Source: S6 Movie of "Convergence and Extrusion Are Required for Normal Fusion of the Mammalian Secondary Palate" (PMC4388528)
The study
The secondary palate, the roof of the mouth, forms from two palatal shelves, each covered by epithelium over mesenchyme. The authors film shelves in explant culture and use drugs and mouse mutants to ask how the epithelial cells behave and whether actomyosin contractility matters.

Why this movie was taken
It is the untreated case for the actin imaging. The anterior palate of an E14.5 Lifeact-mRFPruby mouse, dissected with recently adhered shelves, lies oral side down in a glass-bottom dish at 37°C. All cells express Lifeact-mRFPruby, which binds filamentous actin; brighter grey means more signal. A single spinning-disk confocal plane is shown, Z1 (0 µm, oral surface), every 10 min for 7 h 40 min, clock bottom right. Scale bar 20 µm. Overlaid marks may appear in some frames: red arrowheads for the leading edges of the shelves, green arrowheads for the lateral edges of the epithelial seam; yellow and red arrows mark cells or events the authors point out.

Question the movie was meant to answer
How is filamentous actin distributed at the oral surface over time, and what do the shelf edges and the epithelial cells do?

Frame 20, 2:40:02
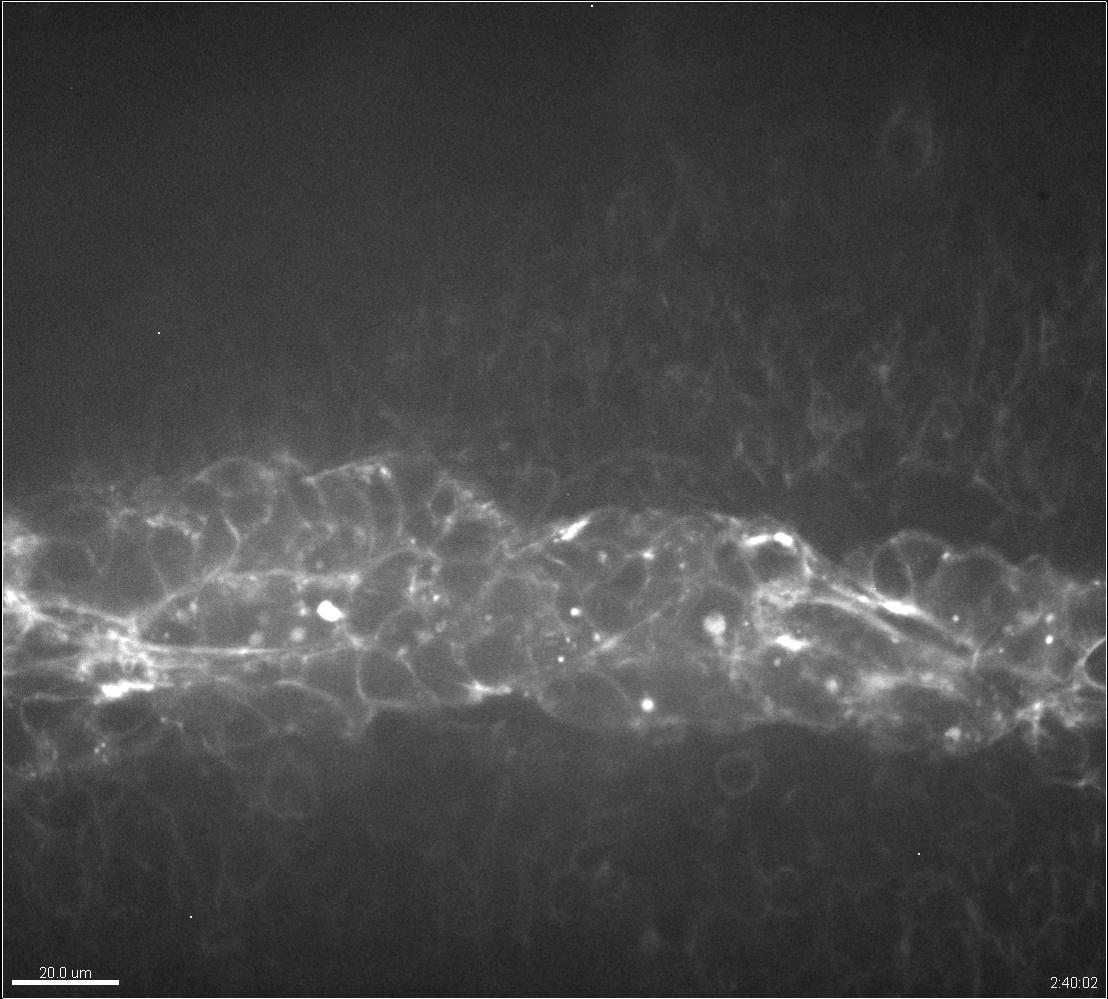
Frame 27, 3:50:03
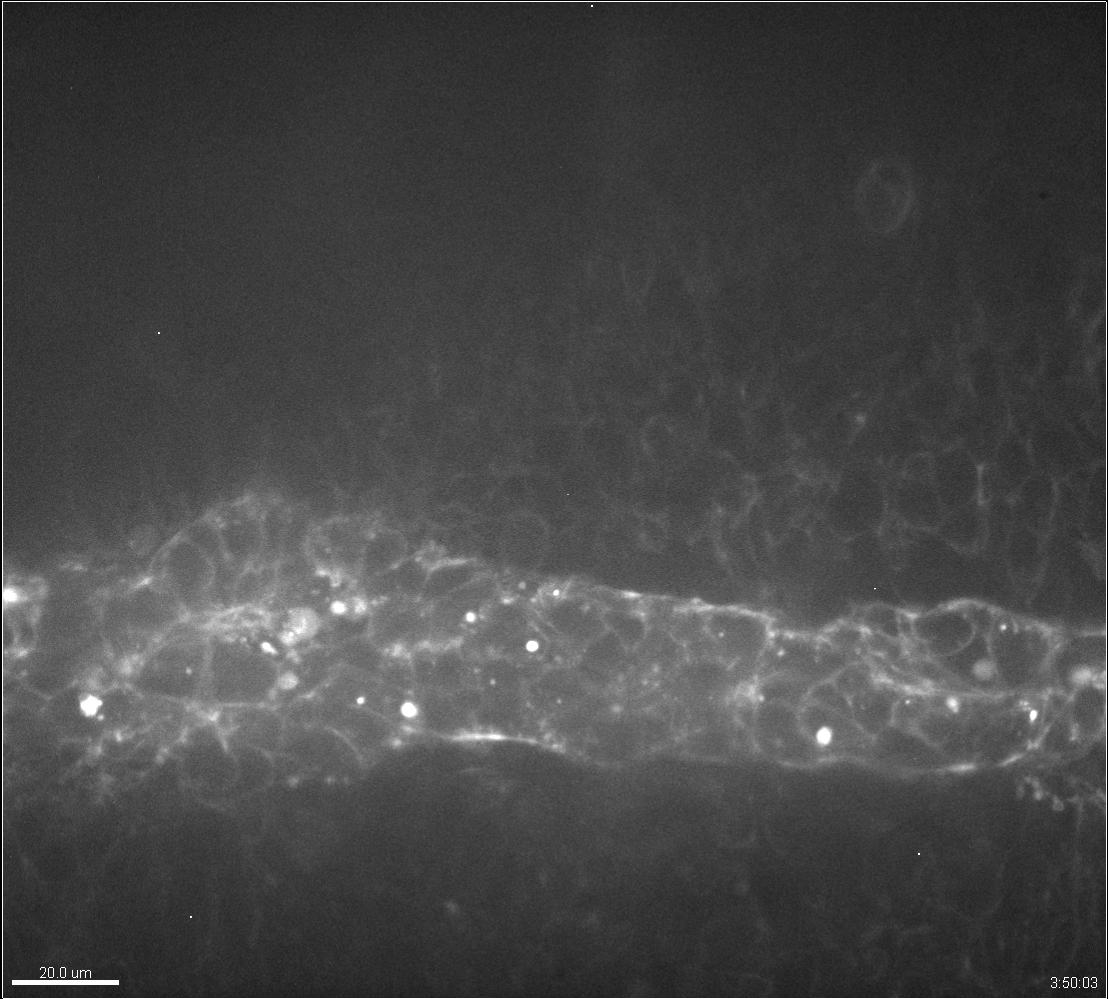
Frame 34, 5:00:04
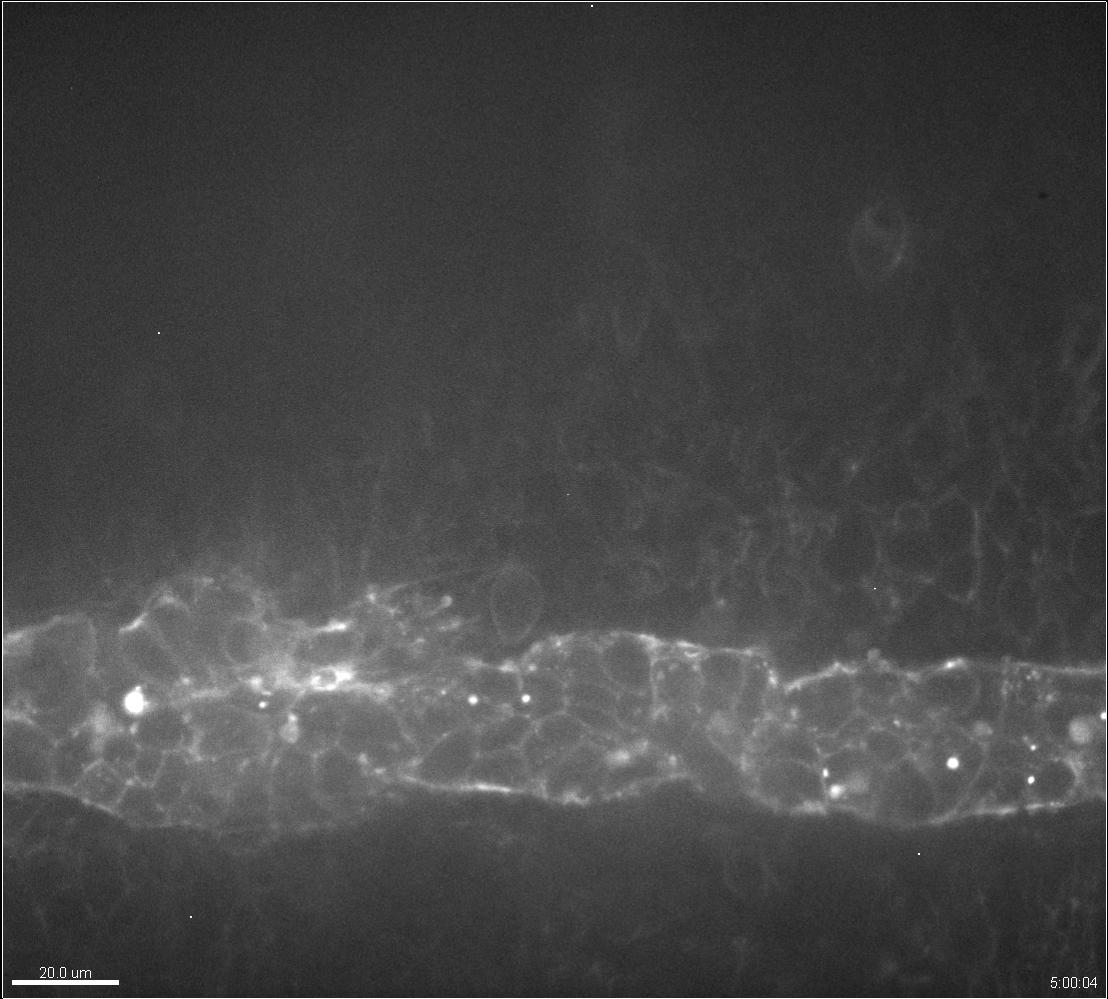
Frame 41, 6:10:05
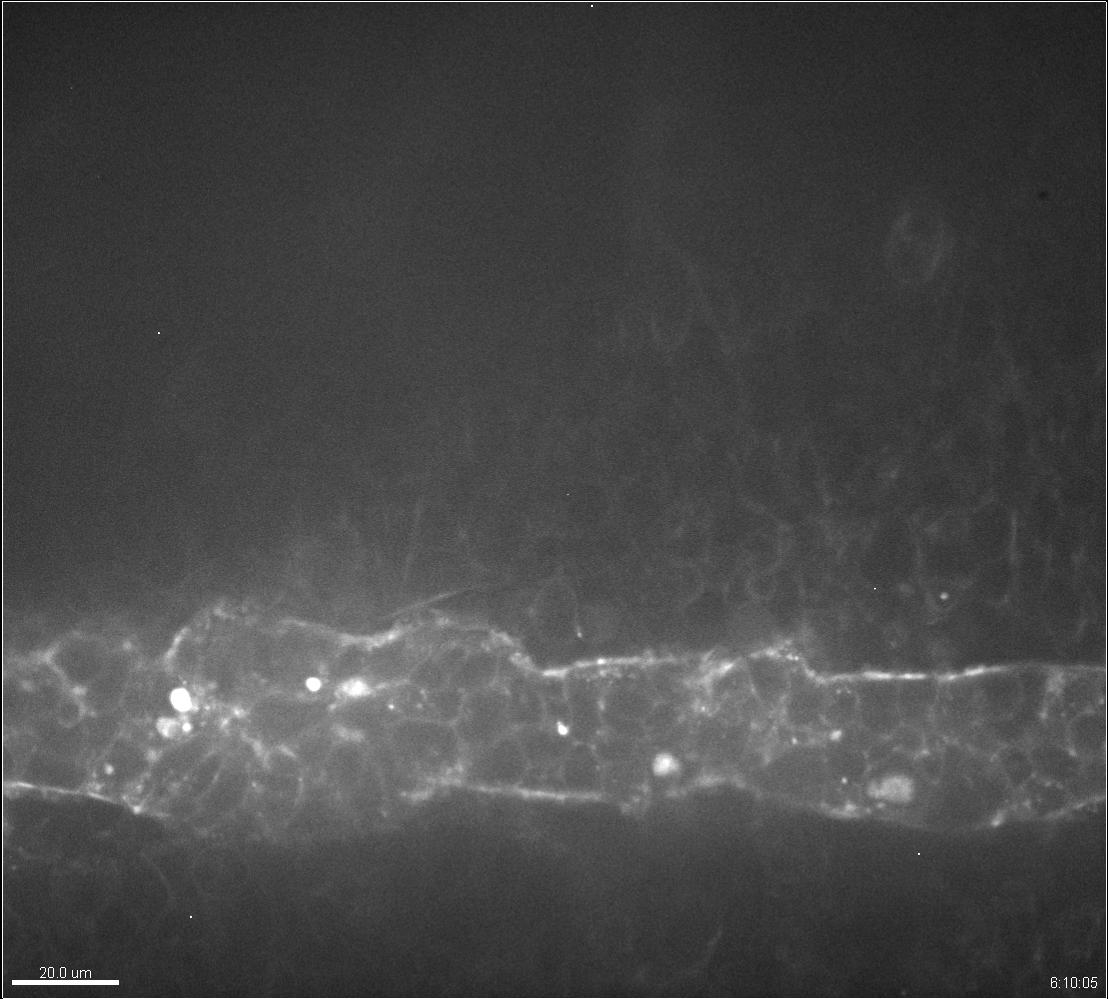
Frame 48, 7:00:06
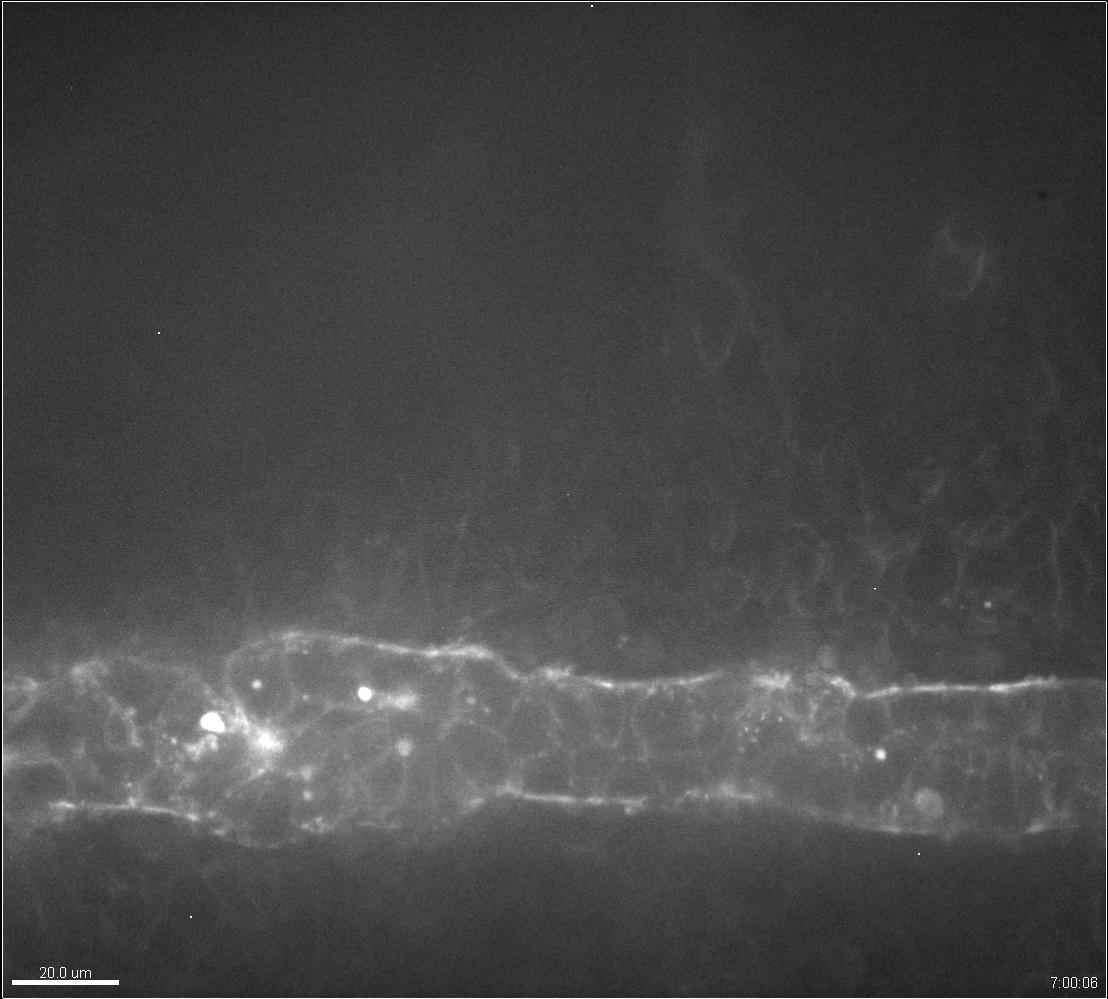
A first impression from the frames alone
One lateral-border F-actin bundle starts as a focus at an indentation, lengthens and then lasts about five hours, while most other assemblies last tens of minutes. Seen: a short focus on this border by about 2:30-2:40 lengthens into an arc at a concave point by 3:00-3:30 and stays recognisable, moving with tissue drift, as a nearly straight bundle to 7:40. Midline stars, fans and bundles in the same plane come and go in well under an hour. Inference: two classes of actin assembly may coexist, short-lived contractile foci within the epithelium and a stable supracellular cable at the epithelium-mesenchyme boundary, the latter growing from a local seed. Whether the cable is epithelial or mesenchymal is not resolved.

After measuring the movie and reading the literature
Seam-edge actin cable was there deeper first
A bright actin cable at one edge of the fusing palate seam seems to grow from a spot and last for hours, but in the one explant filmed a similar cable was already present in deeper planes 40 to 150 minutes earlier, so much of the 'growth' is probably tissue moving into the filmed plane.

When the palatal shelves fuse, the shared epithelial seam becomes flanked by actin cables. The first reader picked one cable segment on the lower border of the oral plane, saw it start as a focus, lengthen and last five hours, and proposed a stable cable grown from a local seed beside short-lived midline assemblies. No full z-stack, photobleaching, tissue-specific reporter or second control explant is available, so growth and turnover cannot be tested directly; everything here is one bundle in one explant.

The basic sequence is there. The bundle measures 10-11 um at 2:30-2:40, 20-23 um by 3:10-3:30, and remains recognisable to 7:40, shortening late. But just before, the 'focus' is the left end of a longer oblique bundle whose right part fades.

Clock-matched planes suggest why it seems to grow. At 5 um depth a 27-31 um bundle sits on this border at 1:50-2:20; at 20 um a similar one is present at 0:20-0:40. The oral plane resembles the earlier 5 um plane more than the later one (6 of 6 pairs at 40 min), and one ring-shaped object outside the seam leaves the 5 um plane before the oral plane. On the lower border, ridges in the oral plane at 2:20-4:00 match the 5 um plane an hour earlier in 52% (null 6%) and an hour later in 19% (null 3%).

Several results go against a simple passage. The upper border shows no such order (36% earlier, 52% later), the lower-border effect is weak after 4:00, and new segments had a clear earlier counterpart in 3 of 4 lower but 1 of 4 upper cases, with nulls too high for a firm test. The two planes' extents differ, and the oral plane keeps its bundle for hours after the 5 um plane dims. I therefore claim passage for this segment only, at about 70%, with some real remodelling or maintenance. Whether the motion is focus drift or the oral displacement reported by the authors is untested.

Border ridges persist about twice as long as interior ones after 2:30 (47% against 29% at 60 min), not before, and on both borders. Axial motion past an upright border could produce this, so two actin classes remain untested. Epithelial junctions end on the bundle, but tissue identity is open.

The paper reports the lateral cable and oral displacement; its other Lifeact figure follows rosettes. Under blebbistatin, border ridges were roughly halved, not absent. PMC9188751, opened, reports pulsing cables at the same interface later. Little is left as new.

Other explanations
1. Local nucleation and lengthening from a seed (about 15%). For: smooth lengthening over 40-60 min with the focus in place; different Z2 extent; upper border lacks the deep-first order. Against: a longer bundle at the same x in Z2 40-70 min before and in Z4 about 150 min before; the focus is what is left of an oblique bundle.
2. In-plane remodelling of the oblique or shelf-edge bundle into the lateral cable (about 15% as the main cause; more likely as a contributor). For: continuity in frames 17-20. Against: does not explain the earlier Z2 and Z4 bundles.
3. Two classes of actin assembly (untested; cannot tell). For: border ridges last about twice as long after 2:30. Against: not before 2:30; an upright border sheet would survive axial motion better than a compact focus; ridge survival is not actin turnover.
4. Flattened mesenchymal cell against the seam (about 20%; a separate question of tissue identity). The reporter is ubiquitous. Several epithelial junctions end on the bundle at 5:30-7:40, which favours but does not prove a multicellular epithelial cable.
5. Bleaching, saturation or splicing: rejected.

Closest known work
PMC4388528 (source; opened by keyword and figures): same lateral cable and same explant; no birth or lifetime of a segment. PMC9188751 (opened by keyword): live SiR-Actin imaging of later seam trails shows pulsing F-actin cables at the epithelial-mesenchymal interface; same location, later stage, pulsing rather than hours-long. PMC6562562 (not opened, search opening only): K14-GFP live imaging of palate edge epithelium. PMC12448320 (not opened, search opening only): review of supracellular actomyosin. Left as new: only the approximate lifetime of border ridges and the deep-first order of one segment.

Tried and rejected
Edge-traced kymograph: trace jumped to interior edges before about 3 h. Whole-frame best-lag test: mostly peaked at zero lag, so paired early/late asymmetry was used. Persistence script failed and was rerun; it mislabels some upper-border ridges as interior. New-segment onset test: too few (8) and nulls too high to be decisive. Blebbistatin detector count: one explant per condition, nonspecific for cables, threshold scaled by tissue brightness. Clock matching without shifts failed, replaced. Z3 has no movie; S9 was not opened.

